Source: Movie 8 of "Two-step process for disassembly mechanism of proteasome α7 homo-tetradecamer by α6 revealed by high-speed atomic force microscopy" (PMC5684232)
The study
The authors use HS-AFM to film single purified human proteasome α7 assemblies in buffer. α7 self-assembles into a double ring of two stacked seven-subunit rings; earlier bulk work showed that adding the α6 subunit converts these into a complex of one α6 and seven α7. The authors ask how α6 and α7 interact.

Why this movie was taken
It uses the α7 S96C variant, chemically cross-linked with a bis-maleimide through cysteines near the interface between the two rings, to test the role of that interface. α6 is in the solution (1 µM in the methods). There is no fluorescent marker: the image is surface topography, with brighter colour meaning greater height. Single panel; 10 frames per second, played in real time; the opening title card shows a 5 nm scale bar. No clock is visible in the frames supplied. The substrate and the molecule's orientation are not stated for this movie.

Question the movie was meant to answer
How do the shape and height of the cross-linked double ring behave over time when α6 is present?

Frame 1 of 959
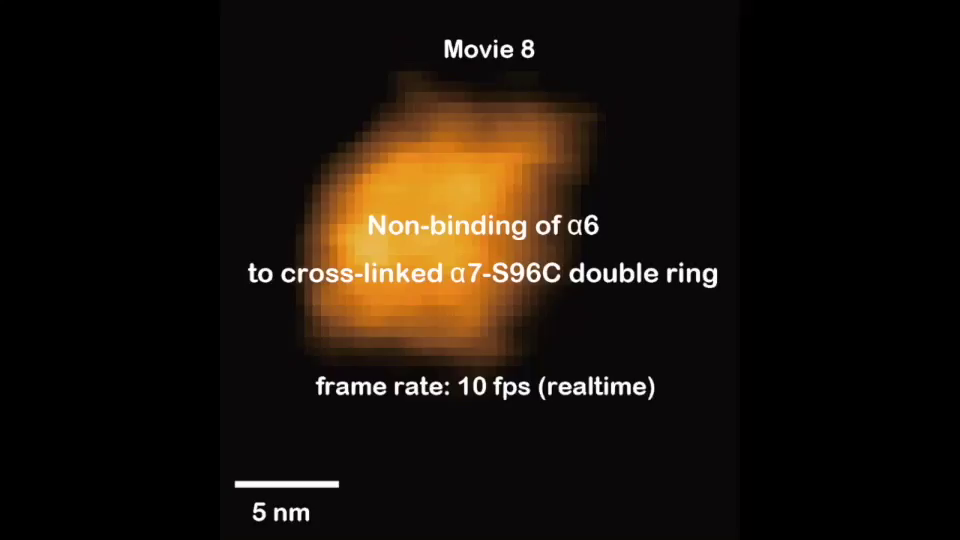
The assembly under the tip is probably still an intact α7 double ring: a single compact, raised particle about 13-14 nm across, close to the roughly 11-12 nm expected for a seven-subunit ring once tip broadening is allowed for. In cells, α7 is one of seven different α subunits that form each outer ring of the 20S proteasome, where the α-ring gates substrate entry. Purified α7 alone instead closes into homo-heptamers, two of which stack into a 14-subunit double ring. Bulk work showed that α6 breaks up this stack, giving complexes of one α6 and seven α7 (PMC4677347).

Here, bis-maleimide bridges joining S96C cysteines near the ring-ring interface should hold the stack together. If α6 must reach that interface, or needs the rings to part, the cross-links should block it. What splitting would look like depends on how the stack lies. With the rings flat it would be a step down in height, from about 9 to 4 nm in later AFM work (PMC6539845); with the stack on its side, a furrow would open between two lobes. A docked α6 should add a new, lasting raised feature; free α6 probably diffuses too fast to be imaged.

The top is broadly high, with no central pore, furrow or separate subunits resolved, and one flank slopes lower, so I cannot tell whether the rings lie flat, tilted or side-on. The title card announces non-binding, but one frame cannot test that, and without a height scale it cannot prove two layers.

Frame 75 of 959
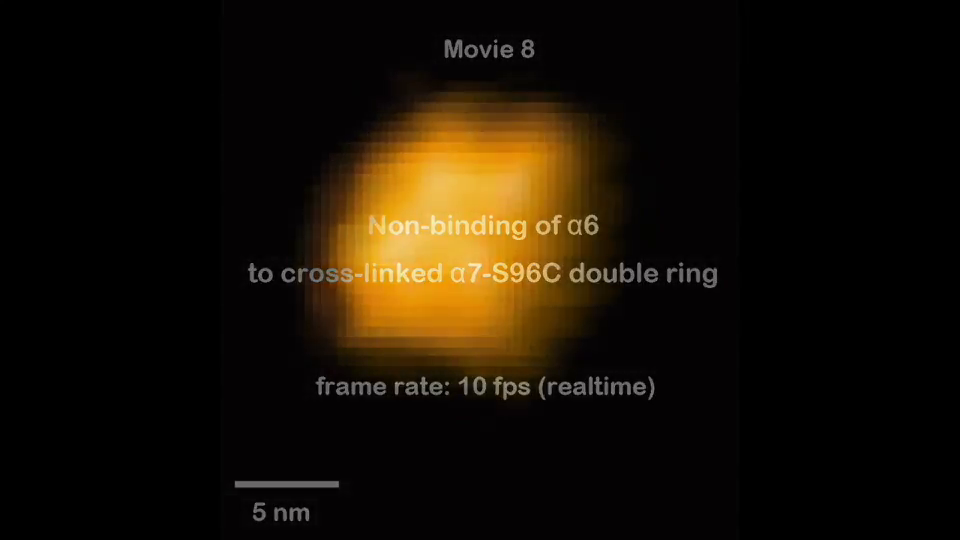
The α7 assembly shows no change here that I can assign to the molecule. Its outline and every fine detail of its top stay identical for about the first two seconds, which no protein scanned ten times a second in buffer would do, so a single still is being held under the title. These seconds therefore cannot count as time during which the cross-linked rings resisted α6.

The latest view blends that still with the incoming recording, so the particle's taller-looking top and its extension over the formerly low flank should not be read as α6 docking or the rings tilting. The incoming image does seem to hold one compact particle of similar size, mostly overlapping the first. That fits a double ring still held together by its bis-maleimide bridges, but height and shape can be followed only once the blend clears.

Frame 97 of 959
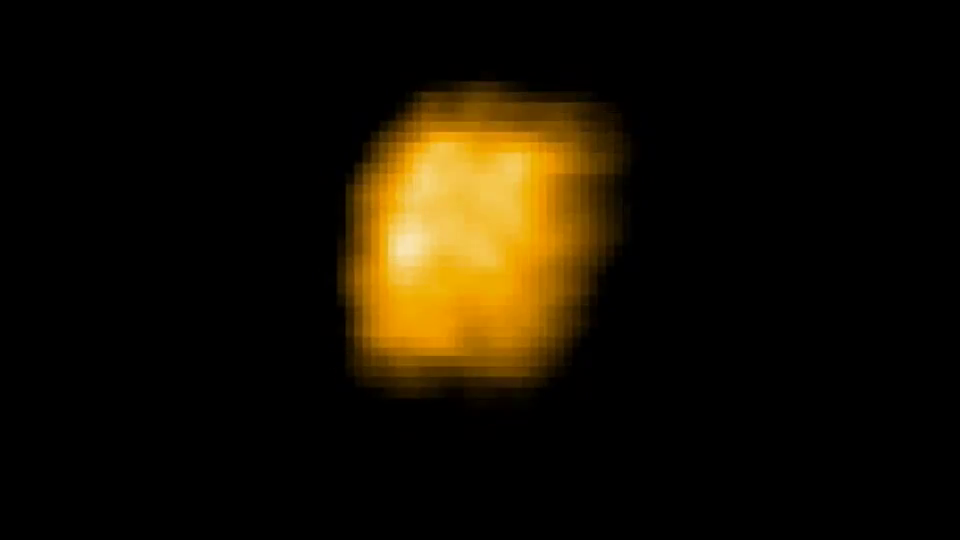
The α7 assembly is now visible without the title blend, and it stays one compact particle about 14 nm across. This first stretch of usable recording is only about three images, or 0.3 s at ten images per second. The broad high plateau keeps its place and apparent height, and the lower flank stays low, so no layer has come off; no furrow divides the top into two lobes either. That fits two rings held by their bis-maleimide bridges, though it is far too short to show that the stack resists α6.

The tallest point is a small peak at the plateau's edge, opposite the low flank. It is present from the first clear view, so I did not see anything arrive. At about 2 nm, it also looks too small for a whole α6 subunit, which should span roughly 4 nm or more before tip broadening. More likely it is a protruding part of α7 or the raised edge of a tilted stack. The rim and a shallow notch opposite the plateau flicker between images, probably from thermal wobble and scan noise.

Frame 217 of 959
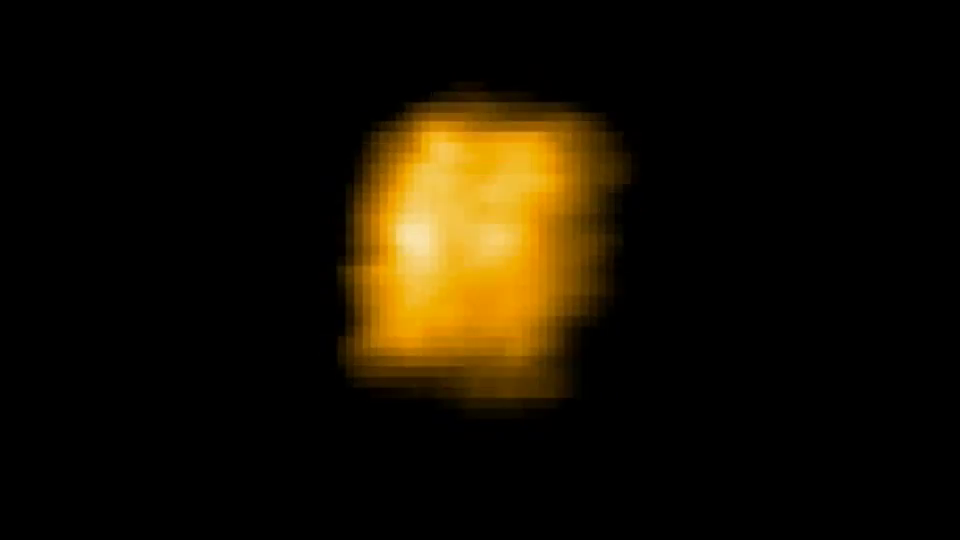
The cross-linked α7 stack stays together through another 4 seconds with α6 in the solution. Its footprint, high plateau and lower flank all persist, with no lasting step down such as the loss of a ring would cause, no furrow opening across it, and no new lasting bump that could be a docked α6. This is what bis-maleimide bridges holding the interface shut would predict, although 4 seconds on one molecule cannot show that they are the cause.

The edge peak fades into the plateau and returns at nearly the same place, more than once. A flexible or slightly rocking part of α7 explains this best; brief α6 contacts at one site are possible, but they would look alike here. The plateau sometimes breaks into patches around a slightly lower middle, but the pattern changes too much to count subunits.

A short spur at the rim lasts a single image, probably a tip streak or a contact lasting milliseconds. Very low, ragged fringes also appear along one edge about 0.8, 1 and 3 seconds in and are gone within an image or two; loosely held material, rocking of the stack or scan noise would look the same.

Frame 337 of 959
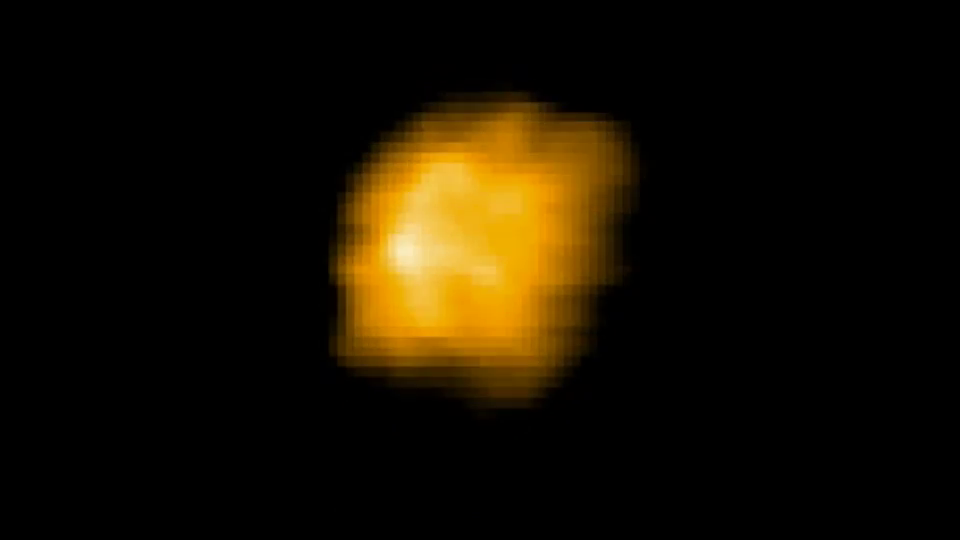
The cross-linked α7 stack still holds together, bringing the usable record to about 8 seconds with neither a lasting drop in height, nor a furrow between two lobes, nor a lasting added bump. At 1 µM α6 and typical protein association rates (10⁵-10⁶ per molar per second, a guess here), an open site should have been met between about once and eight times by now. The absence of change therefore means little yet, and it cannot separate a blocked interface from slow binding.

The high surface sometimes forms a nearly closed rim, roughly 5 nm from crest to crest, around a shallow dip, then opens on the side toward the low flank. That is small for a seven-membered ring, so it could be the inner rim of a tilted α7 ring, or, if the stack lies on its side, a few uppermost subunits of the two rings with a hollow where they meet. The edge peak varies in height yet stays in nearly the same place in almost every view, favouring a fixed part of the assembly over brief α6 visits. The patchy changes reverse, so they look like wobble and scan noise.

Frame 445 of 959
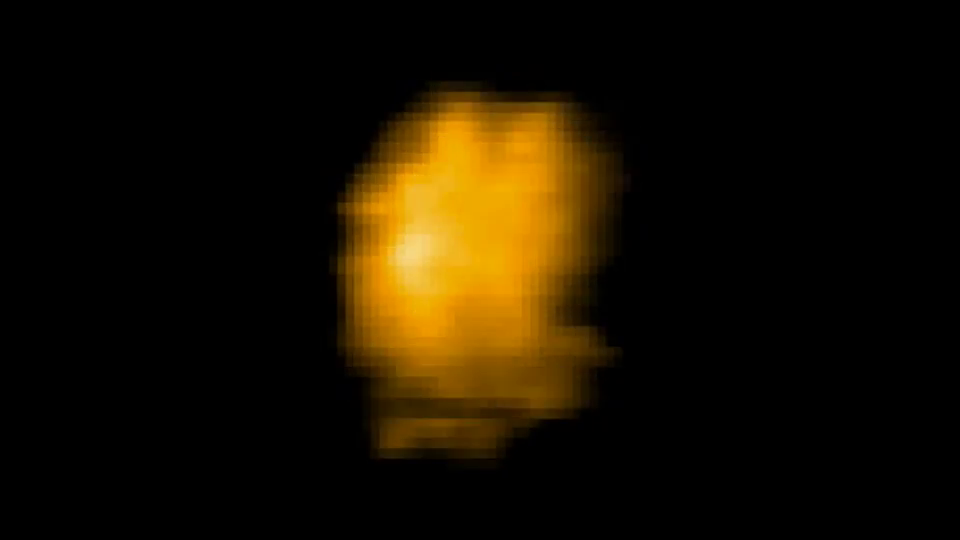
The cross-linked α7 stack stays whole for about 3.5 more seconds, then low material appears along one edge in the last single image of the roughly 12 seconds usable so far. The image 0.1 s earlier shows none of it. A ledge and a separate strip about 6 nm long push the outline 2-3 nm outward, well beyond the usual rim flicker. The edge peak keeps its place; the plateau looks slightly lower, at the bottom of its range so far, but it has dipped as far before and recovered, so I see no sign that a ring has come off.

The new material could be an α6 subunit loosely touching the stack's side: its width is about right, and its broken, line-by-line look suggests something moving while the tip scanned it. A dragged tip, a rocking stack or a loosened piece of α7 would look similar. The opposite end also looks stretched and the top lower, as rocking would give, and fainter fringes flickered at this same edge in the first few seconds. Only persistence would indicate binding. A faint, isolated speck beyond this edge about 1.8 seconds earlier lasted one image, probably noise or a passing molecule.

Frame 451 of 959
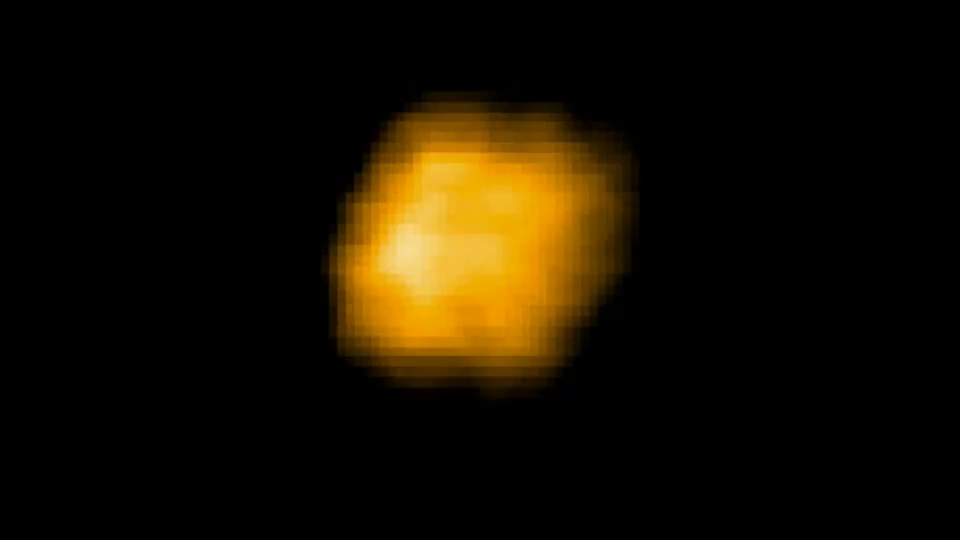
The cross-linked α7 stack loses the low material along its edge within two images, 0.2 seconds, and returns to a compact outline. The strip is already patchier and slightly closer in at the midpoint, with jagged ends that differ from line to line, then only a soft rim remains. The material was present in just two images, about 0.2 seconds in all, so it was not stable α6 docking. If it was α6, it probably touched a weak site on the outside of the stack and left, or was swept off by the tip.

The opposite end of the particle also draws in its high surface, and the plateau rises back toward its usual level, as the strip disappears. A brief rocking of the stack, or a scanning distortion, is therefore somewhat more likely than α6. The edge peak stays nearly in place, so neither ring was lost, and the loosened-α7 idea would require the piece to have settled back.

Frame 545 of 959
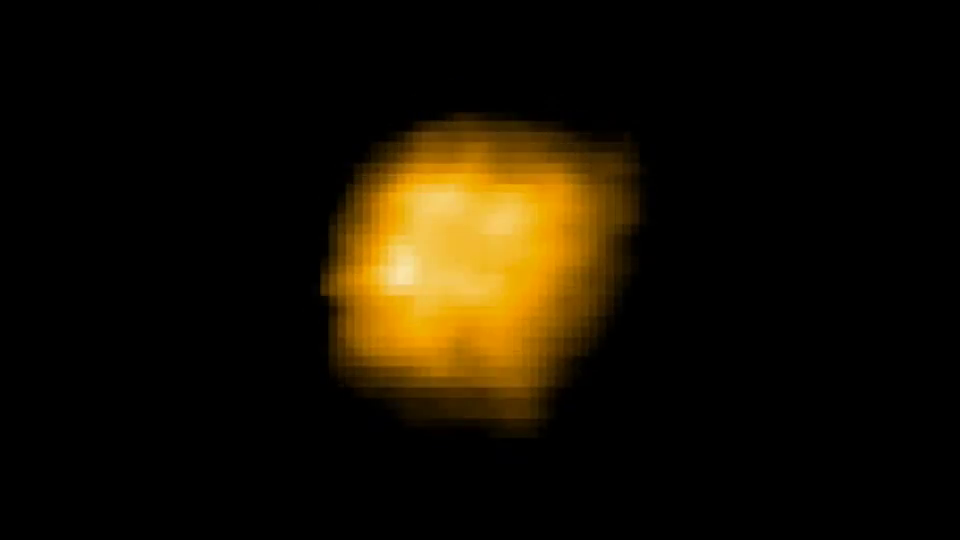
The cross-linked α7 stack stays whole for another 3 seconds or so, taking the usable record to about 15 seconds. No ring-sized drop in height or furrow appears, and the low strip seen earlier does not come back in a comparable form. If that strip was α6, the visit left no lasting change: it neither stayed bound nor started to split the stack. Bis-maleimide bridges keeping the interface closed would explain this, though one molecule cannot rule out slow binding.

The high surface again closes into a rim around a shallow dip midway through, then ends as three high spots roughly 3 nm apart around a slightly lower middle. Neighbouring α7 subunits around a tilted pore could look like this, but so could the uppermost subunits of two rings lying side by side; seven are still not resolved. The slightly higher plateau at the end is too small and recent to call docking. The outline and top shift together by about 1 nm, so this is probably drift rather than a shape change.

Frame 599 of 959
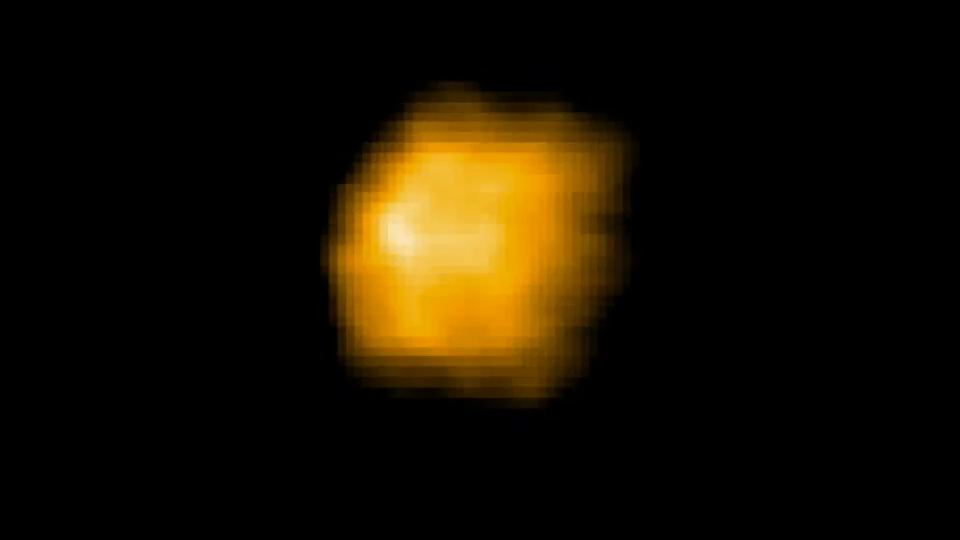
The cross-linked α7 stack remains one piece for another 1.8 seconds, taking the usable record to nearly 17 seconds with no ring-sized loss of height, no furrow and no lasting addition from α6. The whole assembly moves by roughly 1-1.5 nm, mostly in the last 0.8 seconds, undoing its earlier drift. Its edge peak and its upper and lower borders travel together, so this is slow drift or a small slide on the substrate rather than the two rings parting.

The three high spots seen earlier blur and rearrange within a few images. The dip then opens toward the low flank, and by the end a ridge runs inward from the edge peak. So the spots are not rigid at this resolution, although mobile α7 loops or subunits in fixed places remain possible. The edge peak broadens for about 0.3 seconds near the end, then narrows, so it probably reflects α7 flexing or rocking; a brief α6 touch cannot be excluded. Faint spurs on the outer rim last one image each, too short to count as docking.

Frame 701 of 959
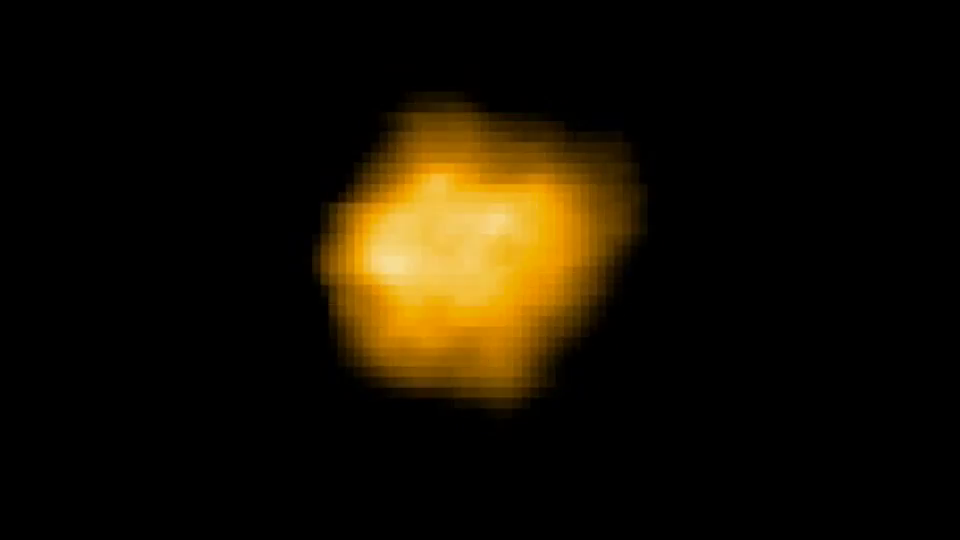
The cross-linked α7 stack stays intact for another 3.4 seconds, bringing the usable record to about 20 seconds with α6 in solution, no ring-sized drop in height and no furrow. Two faint, low lobes beyond one border at 0.6 seconds are gone in the next image, so any α6 contact there lasted about 0.1 seconds; a tip streak would look the same. A tall bar across the plateau, ending in a thin spur beside the edge peak, likewise lasts one image at about 1.6 seconds and is probably a tip-dragged loop or tracking error.

The high surface again forms a broken rim around a shallow dip, with raised spots returning beside the edge peak and across the dip from it. Since they come back in roughly the same places, they probably mark particular α7 subunits or loops. A tilted ring around its pore would do, and so would a stack on its side, whose upper subunits from each ring should make high points about 3-4 nm apart.

In the final view the spot about 5 nm across from the edge peak rises almost as high as it, while the plateau rises and draws in from one border. Probably the stack has rocked slightly, or the tip is tracking differently. Nothing has been added to the outline, and a single view cannot show α6 docking.

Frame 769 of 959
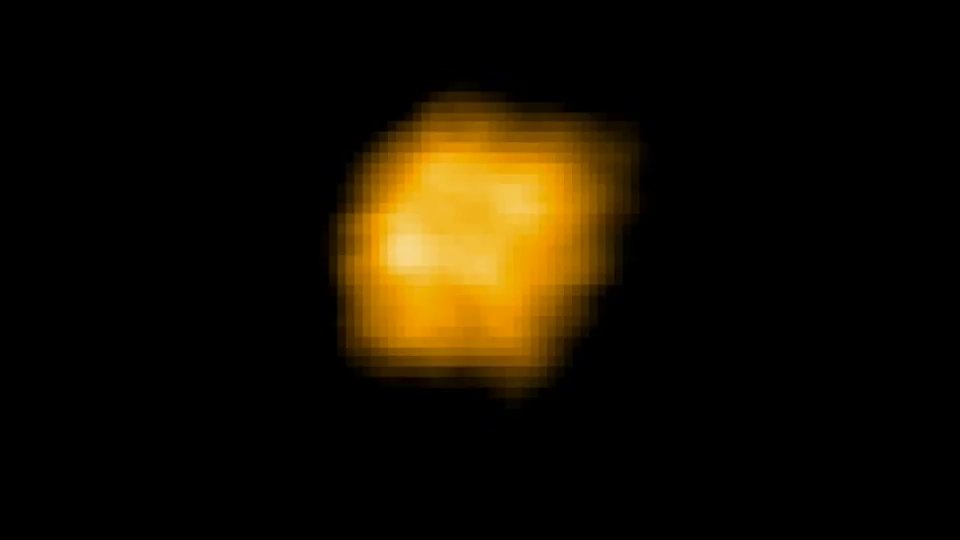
The cross-linked α7 stack stays whole for another 2.3 seconds, about 22 seconds of usable record, with no ring-sized drop in height, no furrow and no lasting addition from α6. The taller plateau I flagged last time is gone in the very next image, so it was rocking or tip tracking rather than the start of docking.

The edge peak is the most restless part. It flattens, shoots outward as a spike only a few scan lines tall, sinks almost to plateau level, then returns broad and high at nearly the same place. The spike lasts one image, and a lower spur at the base, about 0.2 seconds later, also lasts one. Both are probably flexible pieces of α7 dragged by the tip; an α6 subunit touching for about 0.1 seconds or less would look similar, but would have left no lasting mark.

The raised spot about 5 nm across from the peak fades and returns, and the last view again shows a broken rim around a shallow dip. That recurrence fits mobile α7 subunits or loops in fixed places, with seven still unresolved.

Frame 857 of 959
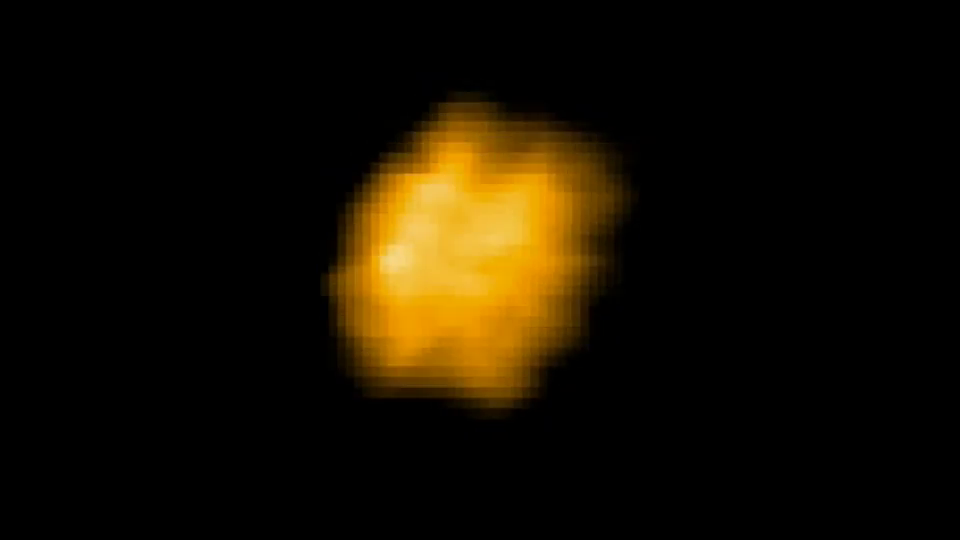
The cross-linked α7 stack stays whole for another 2.9 seconds, about 25 seconds of usable record, with no ring-sized loss of height, no furrow and no lasting addition from α6. The plateau sinks slightly over the first second, then rises unevenly over about 1.4 seconds. It ends in a single image where the whole top stands high and the central dip nearly fills, and drops back in the next. The outline barely changes meanwhile, and a similar rise reversed earlier, so rocking of the stack or changed tip tracking explains this better than α6 docking and leaving. Two thin spurs on the low flank, about 0.7 seconds apart, each last one image and look like tip streaks.

High spots recur beside the edge peak and across the dip, about 3-4 nm from their neighbours. If a ring is tilted toward the tip, these could be raised loops around its pore. If the stack lies on its side, they could be the uppermost subunits of the two rings, which should lie about this far apart. A notch between two of these spots lasts about 1.3 seconds, longer than the usual flicker, and could be a groove between subunits. Still, I can follow only three or four spots, not seven, and tip shape could contribute to the pattern.

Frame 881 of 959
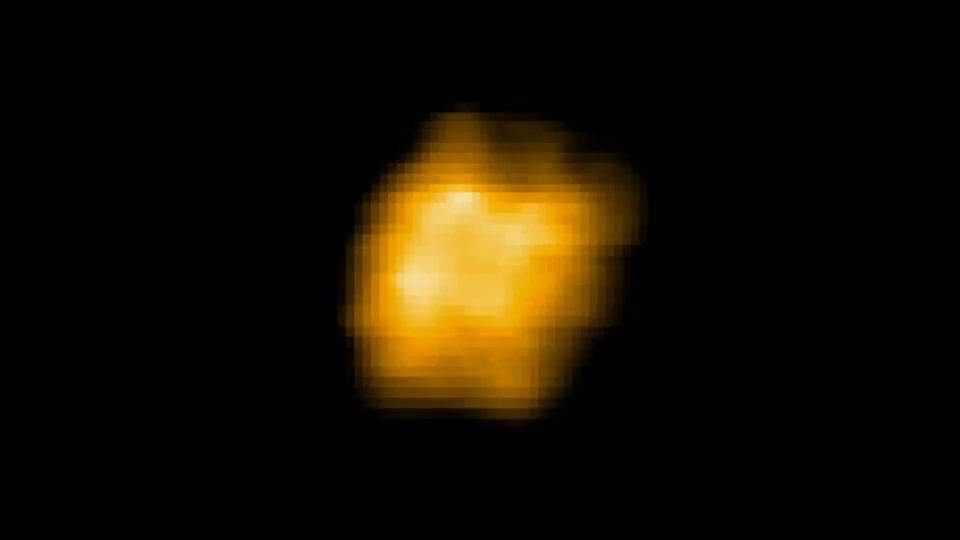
The cross-linked α7 stack stays whole for another 0.8 seconds, about 26 seconds of usable record, with no ring-sized drop in height and no furrow. The raised spot across the dip from the edge peak strengthens, then shoots outward as a streak only a few scan lines tall, present in one image and retracted in the next. At this scan rate those lines probably took only milliseconds, so this looks like the tip dragging a mobile α7 loop or the tip briefly losing the surface. An α6 contact is possible, but docking is not. The whole assembly ends about 1 nm away, so the tip may also have nudged it.

By the end, four high spots surround the dip, as they did more faintly earlier in this stretch. Spaced 3-4 nm apart, they nearly close a rim only about 5 nm across, too small for seven subunits at that spacing. Raised loops on a tilted or blurred ring fit; so, perhaps more simply, do two upper subunits from each of two rings lying on their side, with the dip where the four meet.

